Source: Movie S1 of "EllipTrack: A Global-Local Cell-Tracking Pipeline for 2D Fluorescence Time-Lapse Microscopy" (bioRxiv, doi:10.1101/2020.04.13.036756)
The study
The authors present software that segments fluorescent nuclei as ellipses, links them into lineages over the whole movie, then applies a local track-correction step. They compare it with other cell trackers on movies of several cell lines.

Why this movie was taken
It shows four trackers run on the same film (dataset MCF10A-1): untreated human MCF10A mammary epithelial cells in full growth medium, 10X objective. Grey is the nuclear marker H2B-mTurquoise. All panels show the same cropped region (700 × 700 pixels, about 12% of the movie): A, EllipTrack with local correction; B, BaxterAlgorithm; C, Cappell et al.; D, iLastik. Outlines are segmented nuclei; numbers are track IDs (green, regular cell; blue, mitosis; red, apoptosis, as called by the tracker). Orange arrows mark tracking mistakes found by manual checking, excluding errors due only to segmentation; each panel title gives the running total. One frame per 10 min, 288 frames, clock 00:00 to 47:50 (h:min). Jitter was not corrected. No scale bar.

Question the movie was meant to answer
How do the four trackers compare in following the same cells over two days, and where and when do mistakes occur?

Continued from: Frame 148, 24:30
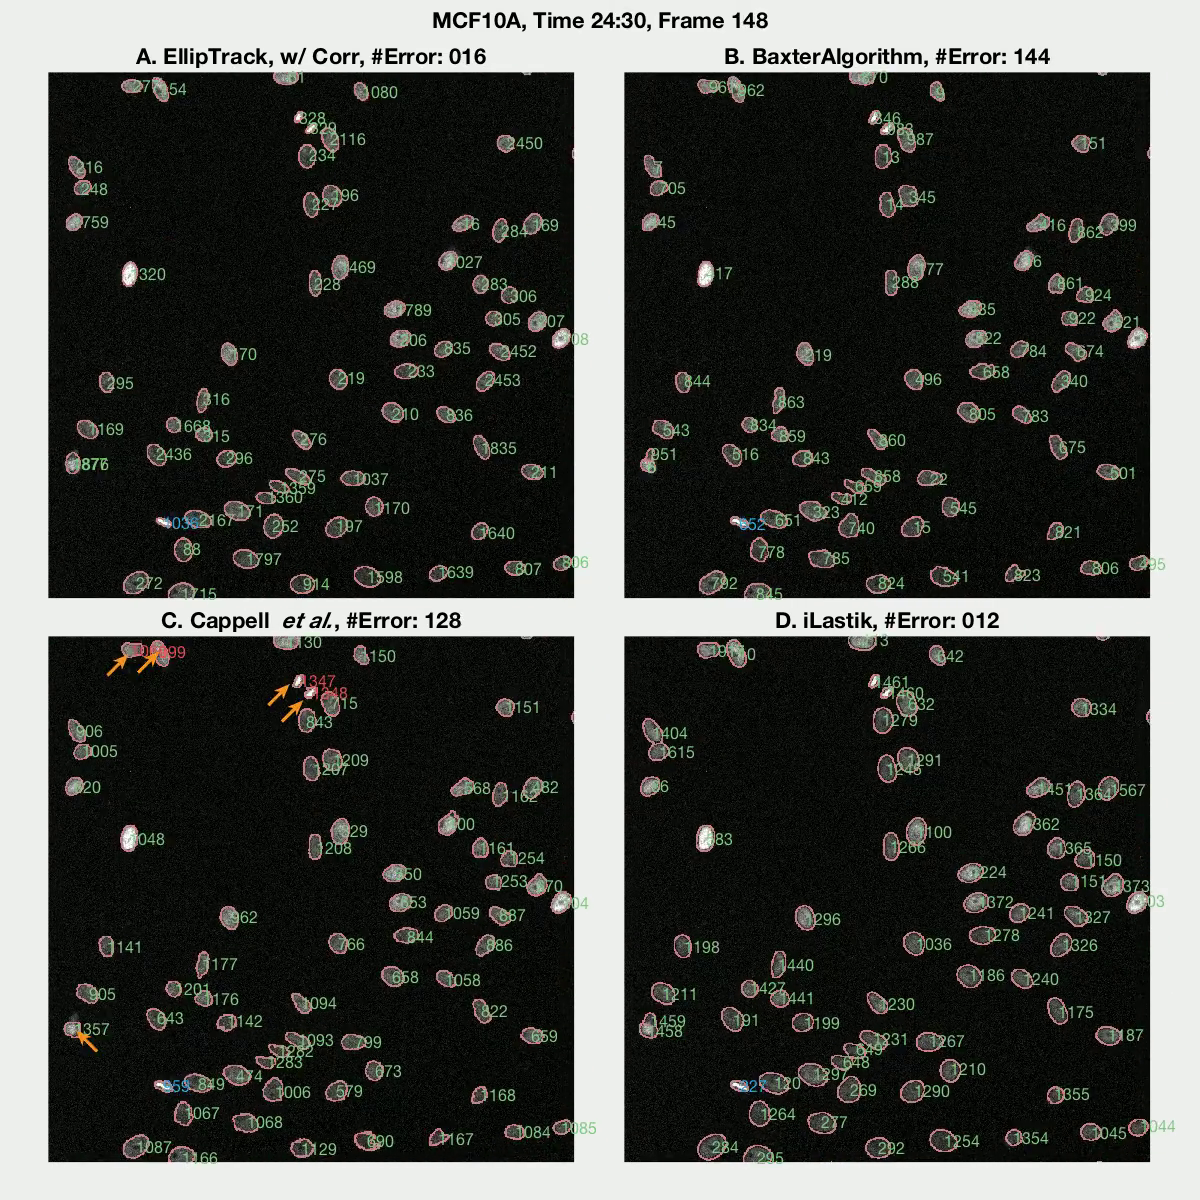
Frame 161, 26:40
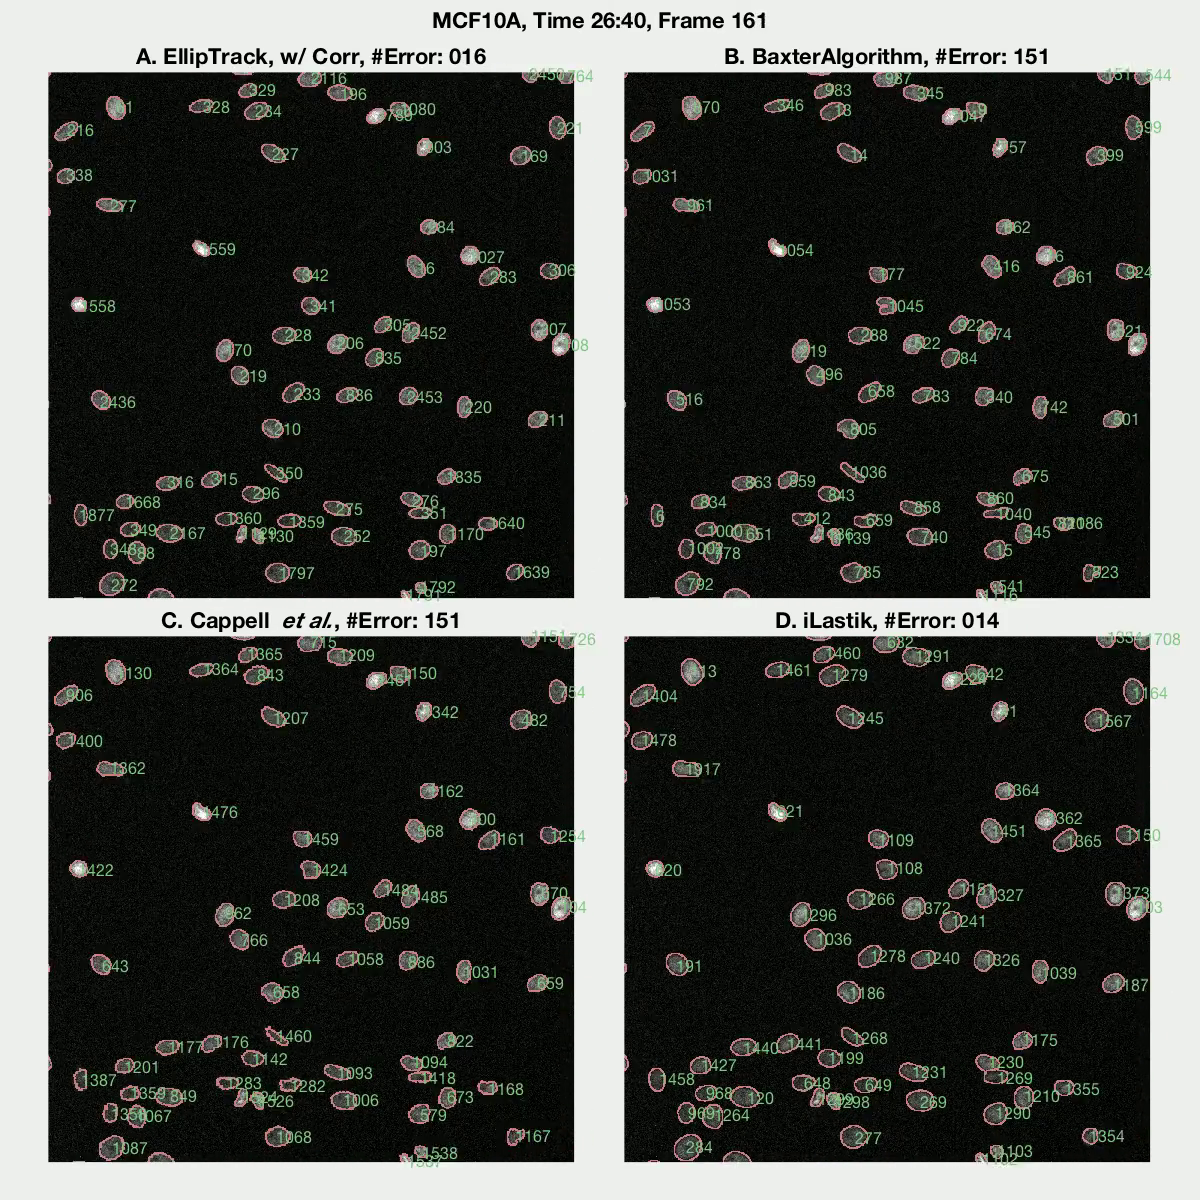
The culture keeps dividing asynchronously, with at least five more cells producing daughters. The large bright oval divides: its nucleus compacts from 25:00, is two bright masses by 25:30, and these crawl well apart by 26:40, so it was a healthy cycling cell. Both daughters stay brighter than their neighbours. Because their parent was already bright, they probably inherited extra H2B reporter, a long-lived histone shared out with the chromosomes, or extra DNA, rather than remaining condensed.

The lower-left plate has yielded two dim nuclei by 24:50, confirming metaphase. In the lower group, a cell condenses at 24:50 and is a pair at 25:10; its daughters then travel about six nuclear lengths apart. Another there is bright at 26:10 and two small nuclei by 26:30.

A central cell divides just as a migrating neighbour passes, and Cappell confuses that neighbour with the new family. Cappell gains most errors, again calling newborn nuclei apoptotic. Totals: EllipTrack 16, Baxter 151, Cappell 151, iLastik 14.

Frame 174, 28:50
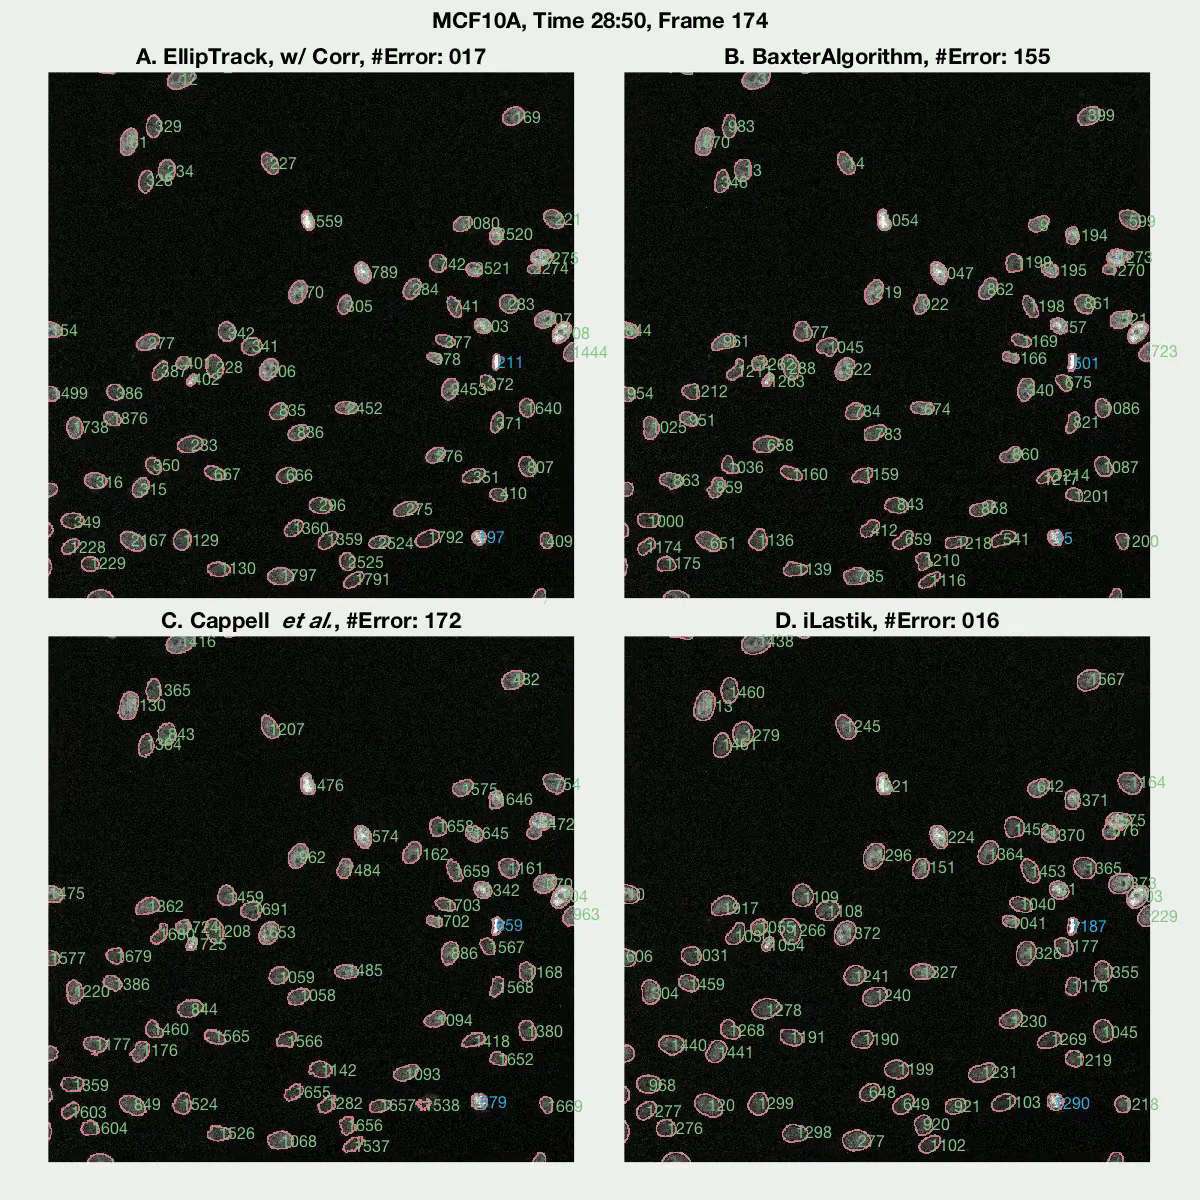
Division now runs through most of the culture: at least eight cells complete mitosis in about two hours, widely scattered and at different times. Two neighbours in the right-hand group compact together at 27:40, one of them already large and bright; by 28:10 each has been replaced by two dimmer nuclei. A left-side cell condenses at 27:20 and is a pair by 28:10. At 28:50 a narrow, intense bar, probably a metaphase plate seen edge-on, and a bright nucleus lower down are both called mitotic by all four trackers.

One bright daughter of the large oval leaves by the left edge. The other stays bright about three hours after division while crawling some six nuclear lengths, which supports inherited extra H2B rather than lasting condensation. Another bright cell crosses open substrate to join the right group.

Cappell passes Baxter in errors, calling cells apoptotic when they are leaving through the top or still alive in a crowd. Totals: EllipTrack 17, Baxter 155, Cappell 172, iLastik 16.

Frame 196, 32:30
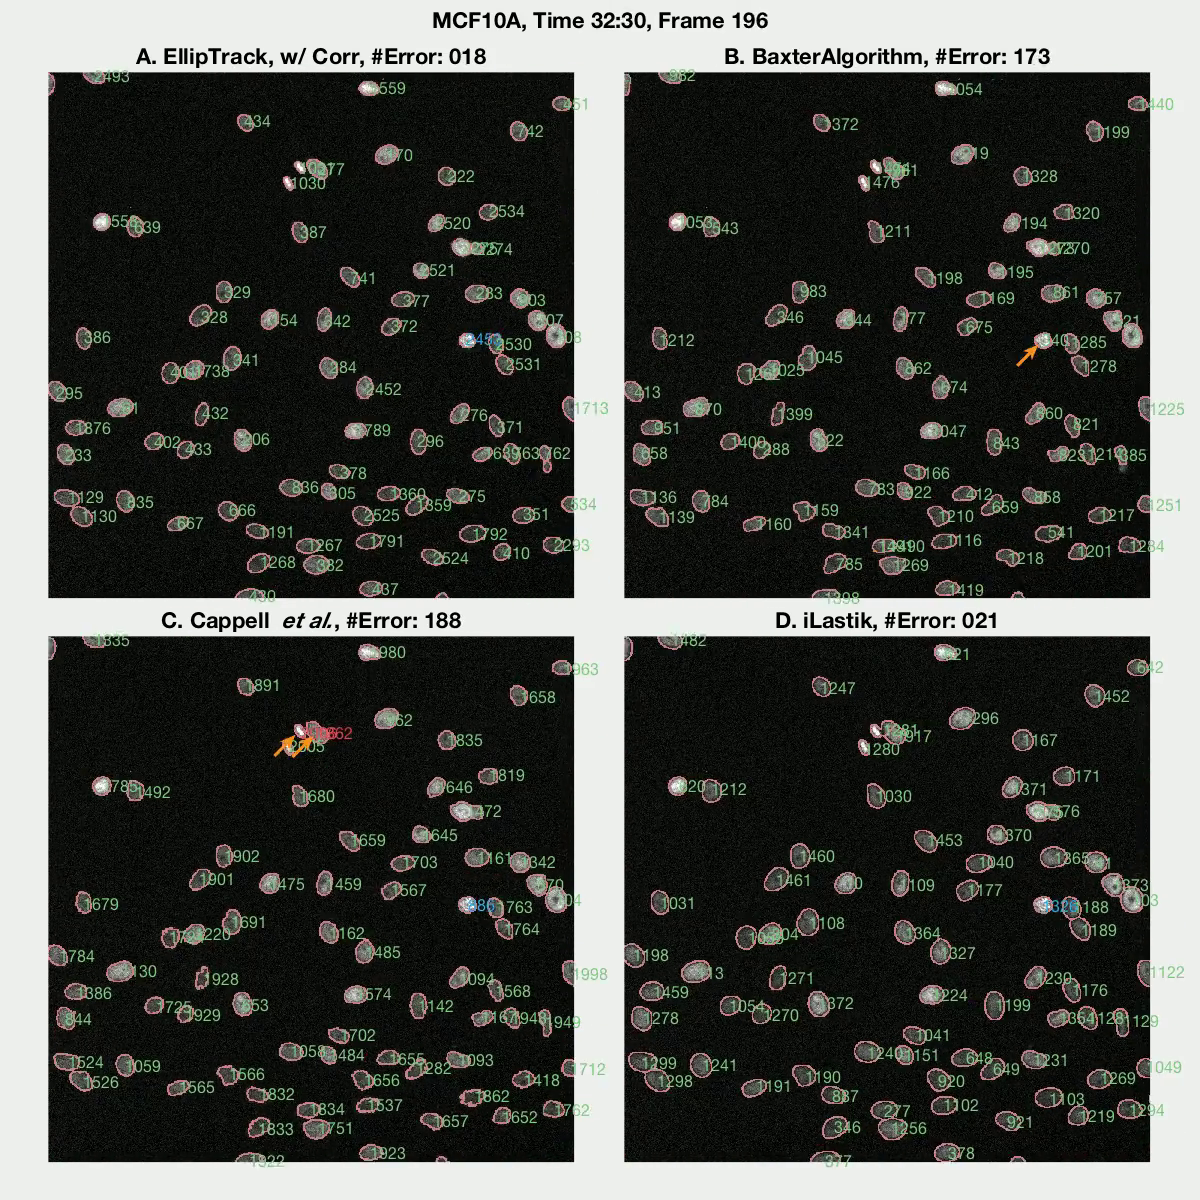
Cells keep dividing one by one while migration reshuffles the population. The edge-on bar at 28:50 was a metaphase plate: two daughters replace it by 29:30, as also happens for the lower bright nucleus. Condensed pairs then appear at the lower margin at 30:00, near the top at 30:40 and at lower right by 31:20, with daughters still in view dimming within about an hour. Beside the path of a bright migrating cell, another nucleus condenses at 31:50 and is two compact masses by 32:30, pressed against a neighbour that Cappell calls apoptotic. A compact nucleus at right is probably entering mitosis; Baxter alone misses it.

The large oval's departed bright daughter apparently returns from the left, since Baxter and iLastik give it and its sister consecutive IDs. Both remain bright nearly seven hours after division, strengthening the inherited-H2B explanation. One large upper-left nucleus crawls over ten nuclear lengths into the lower group.

Totals: EllipTrack 18, Baxter 173, Cappell 188, iLastik 21.

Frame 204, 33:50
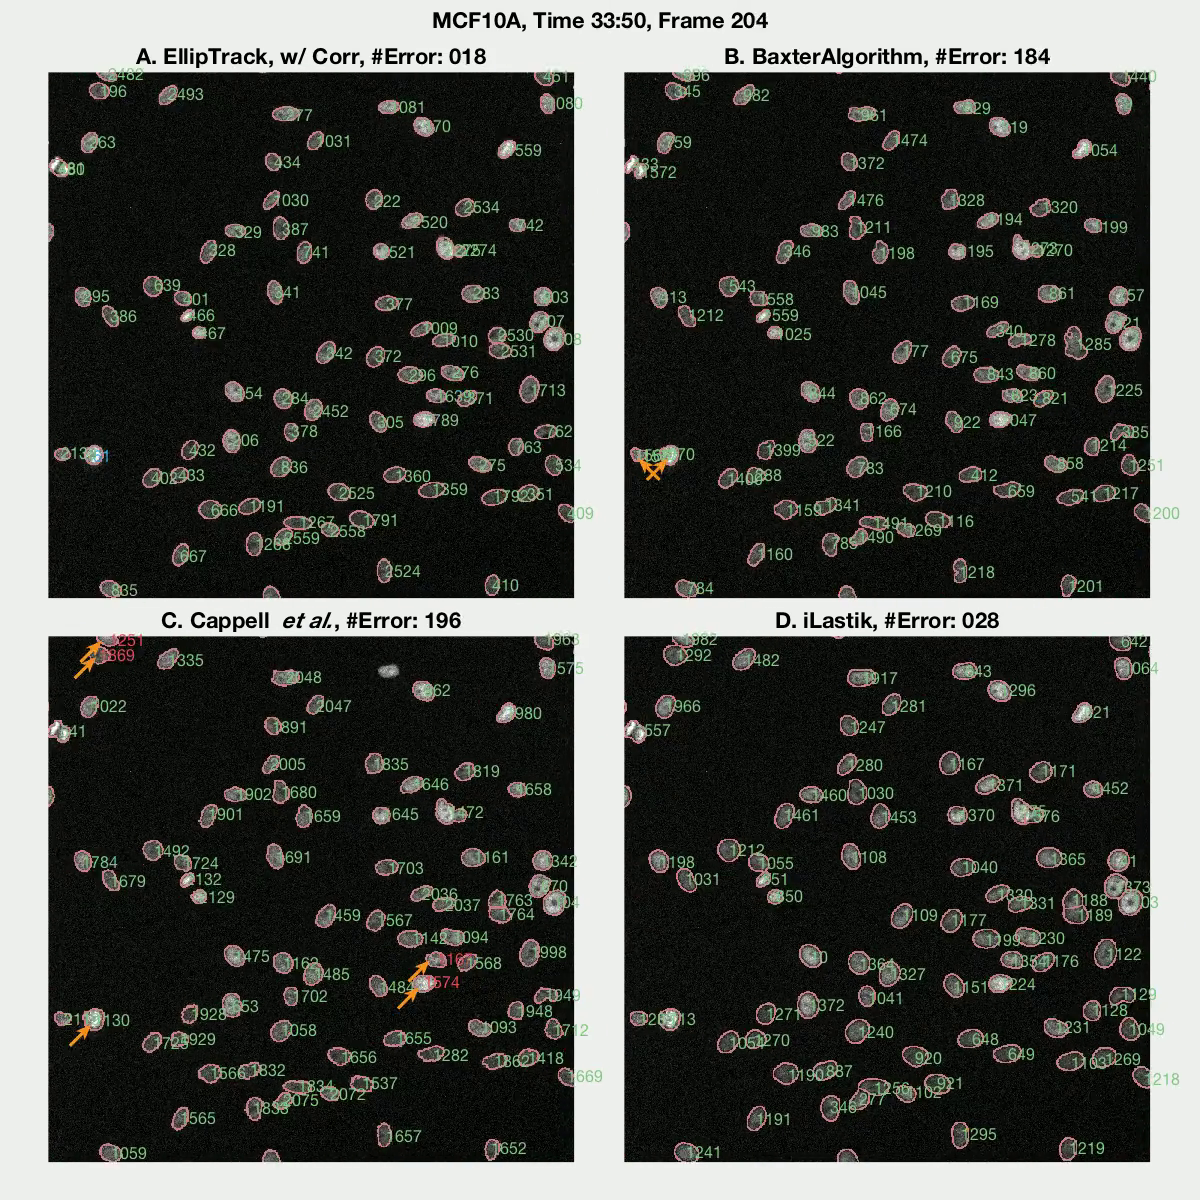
The culture keeps dividing one cell at a time. The compact nucleus at right was indeed in mitosis: it is two condensed masses by 32:40 and two dim daughters by about 33:00. The pair near the top also decondenses and spreads apart, while the neighbour Cappell called apoptotic survives. A lower-group cell yields two bright masses by 33:00, then dim daughters. At left-centre, another condenses at 33:20 and splits by 33:40; its small nuclei are still bright, as expected in newborn G1 cells. A large left-side nucleus brightens steadily but remains single, probably before anaphase, and only EllipTrack labels it mitotic. A bright pair at the left edge may be another division.

The large oval's bright daughters go separate ways: one leaves at left by 33:40, while the other crawls about eight nuclear lengths right, still bright eight hours after birth. The ring-shaped nucleus stays undivided.

Cappell calls several intact nuclei apoptotic. Totals: EllipTrack 18, Baxter 184, Cappell 196, iLastik 28.

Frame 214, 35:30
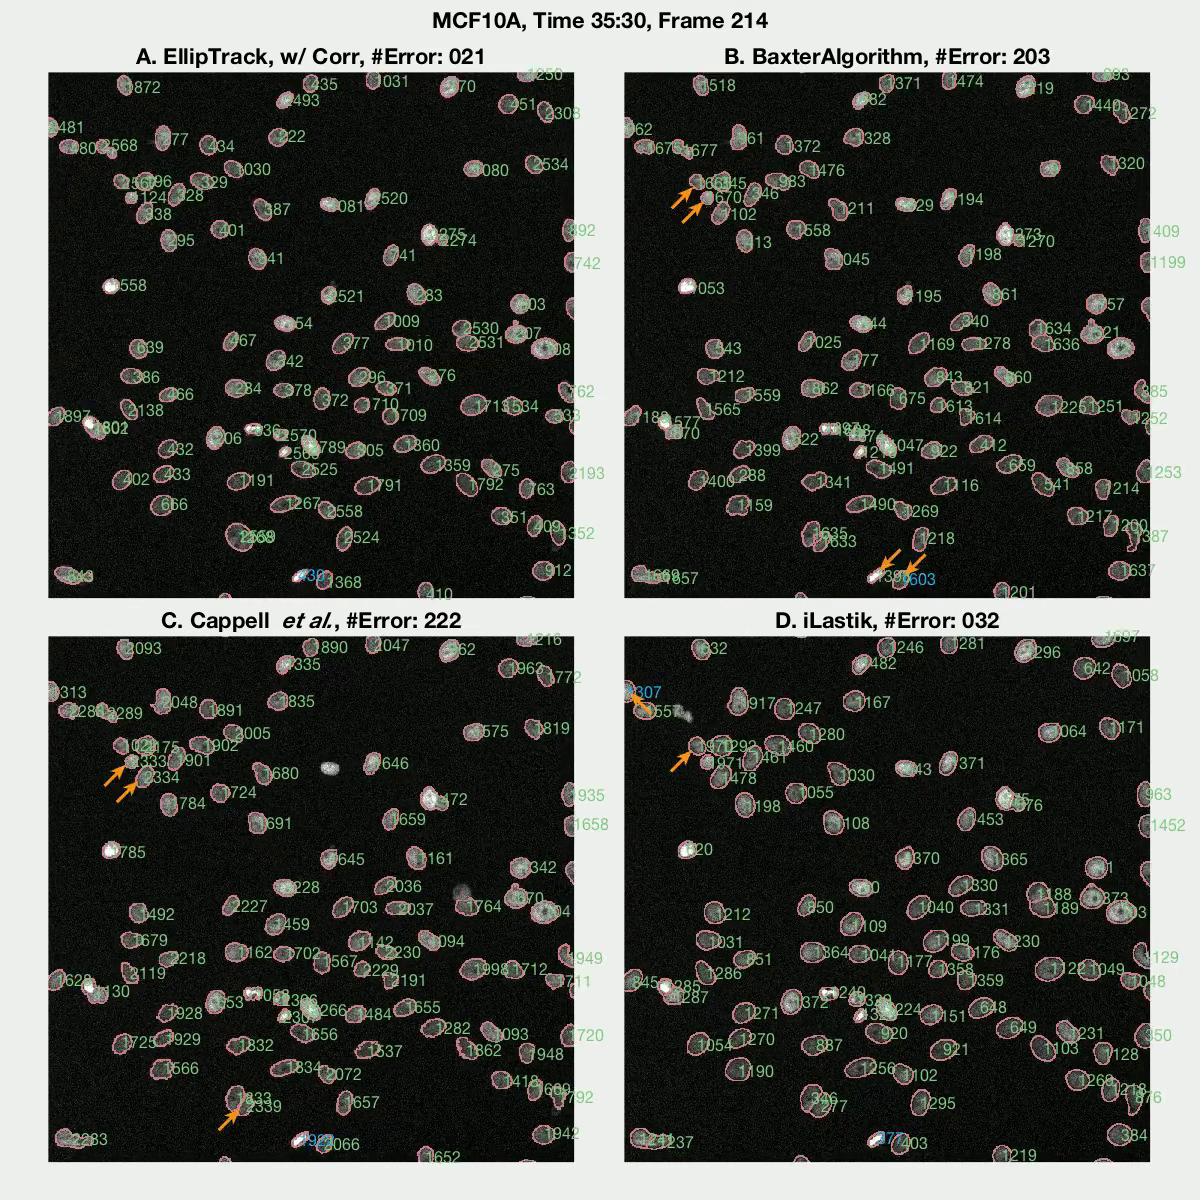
Dividing cells and leftward migration now converge in the upper-left group. Several interphase nuclei crawl in, one about five nuclear lengths. Among them a cell is bright and condensed by 34:40, splits its chromosomes by 35:00 and is two dim daughters now. All four trackers err there, as newborn sisters mix with arriving neighbours.

The brightening left-side nucleus is a pair by 34:10, so its EllipTrack mitosis call was right. At right-centre, a cell Cappell called apoptotic at 33:50 instead divides by 34:10. In the lower centre, one cell forms a plate at 35:00 and separates it by 35:10, while its neighbour is now condensed. Another cell at the lower margin forms a plate; Baxter assigns mitosis to its interphase neighbour.

The large oval's daughters swap: one leaves at right, and its sister apparently returns from the left, still very bright. Inherited H2B remains likely, though renewed condensation is possible.

Totals: EllipTrack 21, Baxter 203, Cappell 222, iLastik 32.

